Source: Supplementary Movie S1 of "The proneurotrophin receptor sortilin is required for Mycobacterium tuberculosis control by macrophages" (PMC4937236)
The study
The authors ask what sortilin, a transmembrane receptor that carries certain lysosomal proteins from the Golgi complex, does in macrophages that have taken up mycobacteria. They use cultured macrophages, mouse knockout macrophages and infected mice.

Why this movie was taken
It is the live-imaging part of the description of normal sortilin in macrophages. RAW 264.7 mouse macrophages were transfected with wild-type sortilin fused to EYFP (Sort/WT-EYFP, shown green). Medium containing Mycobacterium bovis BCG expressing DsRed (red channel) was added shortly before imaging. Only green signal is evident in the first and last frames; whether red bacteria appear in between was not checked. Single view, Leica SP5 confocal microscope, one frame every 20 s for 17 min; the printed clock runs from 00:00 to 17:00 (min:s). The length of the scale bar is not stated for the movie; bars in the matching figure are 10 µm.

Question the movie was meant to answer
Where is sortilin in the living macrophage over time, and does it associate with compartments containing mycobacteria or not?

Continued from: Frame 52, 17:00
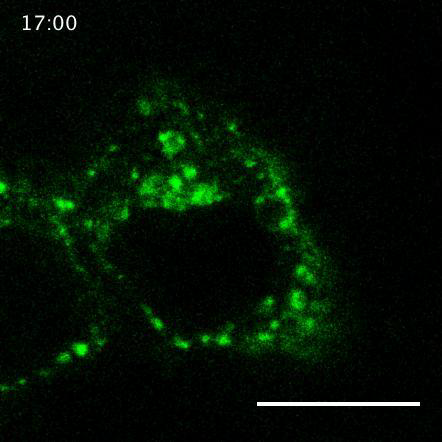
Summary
Sortilin, a sorting receptor, carries selected lysosomal proteins from the Golgi to endosomes in other cells [PMC9356209]. Here, Sort/WT-EYFP occupies a juxtanuclear, probably Golgi, store from 00:00 to 17:00, while smaller compartments, probably endosomes and carriers, rearrange constantly around the nucleus. This traffic began before any bacterium appeared and continued after the first was lost from view.

One DsRed mycobacterium came into view at 01:00–01:20, stayed at the macrophage margin and was probably engulfed by about 06:00. As it turned to lie along the margin, sortilin lined most of its outline on both sides, from about 05:20 to 07:00; the lining became one-sided by 07:20 and was gone by 08:00. From 08:20 the bacterium moved along the nuclear edge toward the sortilin store, strengthening the case for internalisation, with only local sortilin contacts, the largest at 13:40. A sortilin-lined vacuole without visible bacteria lay beside it, faintly at 09:00–09:20 and clearly from 10:20–10:40. The bacterium faded at 14:00 and was gone by 14:20, probably out of focus. Other bacteria drifted past without visibly redirecting sortilin.

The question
The movie answers this largely, for one bacterium. It clearly shows sortilin in a stable juxtanuclear store, mobile peripheral compartments and ring-like membranes. It supports association with a probable young phagosome: sortilin bordered roughly 60–90% of the rod's outline for between one and two minutes, far more than other parts of the same cell's margin would give by chance. Later contacts are small or absent, as at 10:00 and 11:20, so the association is transient in this plane.

It does not prove that sortilin entered the phagosome membrane. No membrane or phagosome marker confirms uptake or fusion, a single plane cannot exclude endosomes packed against the rod, and 20 s sampling could miss brief fusion. It follows one probable phagosome for minutes, so later recruitment remains open. The receptor is a transfected fusion; in other cells overexpression can push such receptors to the cell surface [PMC9356209].

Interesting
1. The sortilin sheath forms and disappears within about two minutes. Endosomes might fuse with the new phagosome and the receptor then be retrieved, or they might only crowd around it as it passes through thin cytoplasm. Confidence is high for the two-sided lining, moderate for membrane recruitment and low for retrieval, because the rod was tilting as the lining faded. Fast volumetric imaging with a phagosome-membrane marker, photoactivatable sortilin and trafficking-defective tail mutants would distinguish these.

2. The sortilin-lined vacuole, about 2 µm across if the bar is 10 µm, persists with interruptions to 17:00. A very faint sortilin-bearing projection at the nearby cell edge, enclosing a rounded space at 11:20, would fit ruffling and a macropinosome; a swollen endosome is an alternative. I am fairly confident it is a separate organelle, but unsure of its origin. Fluorescent dextran, Rab5/Rab7 markers and fast z-stacks, with uninfected controls, would test this.

3. The bacterium moves about 1 µm toward the sortilin store between 08:20 and 09:00, then largely stalls. The pace is near the 30 nm/s of phagosomes in J774 macrophages, where small phagosomes also move back and forth [PMC5719076]. Motor-driven transport could bring it nearer outgoing carriers; cell reshaping is an alternative. Confidence is moderate for movement, low for mechanism. Tracking relative to the nucleus with labelled microtubules, and acute inhibition of dynein or actin, would help.

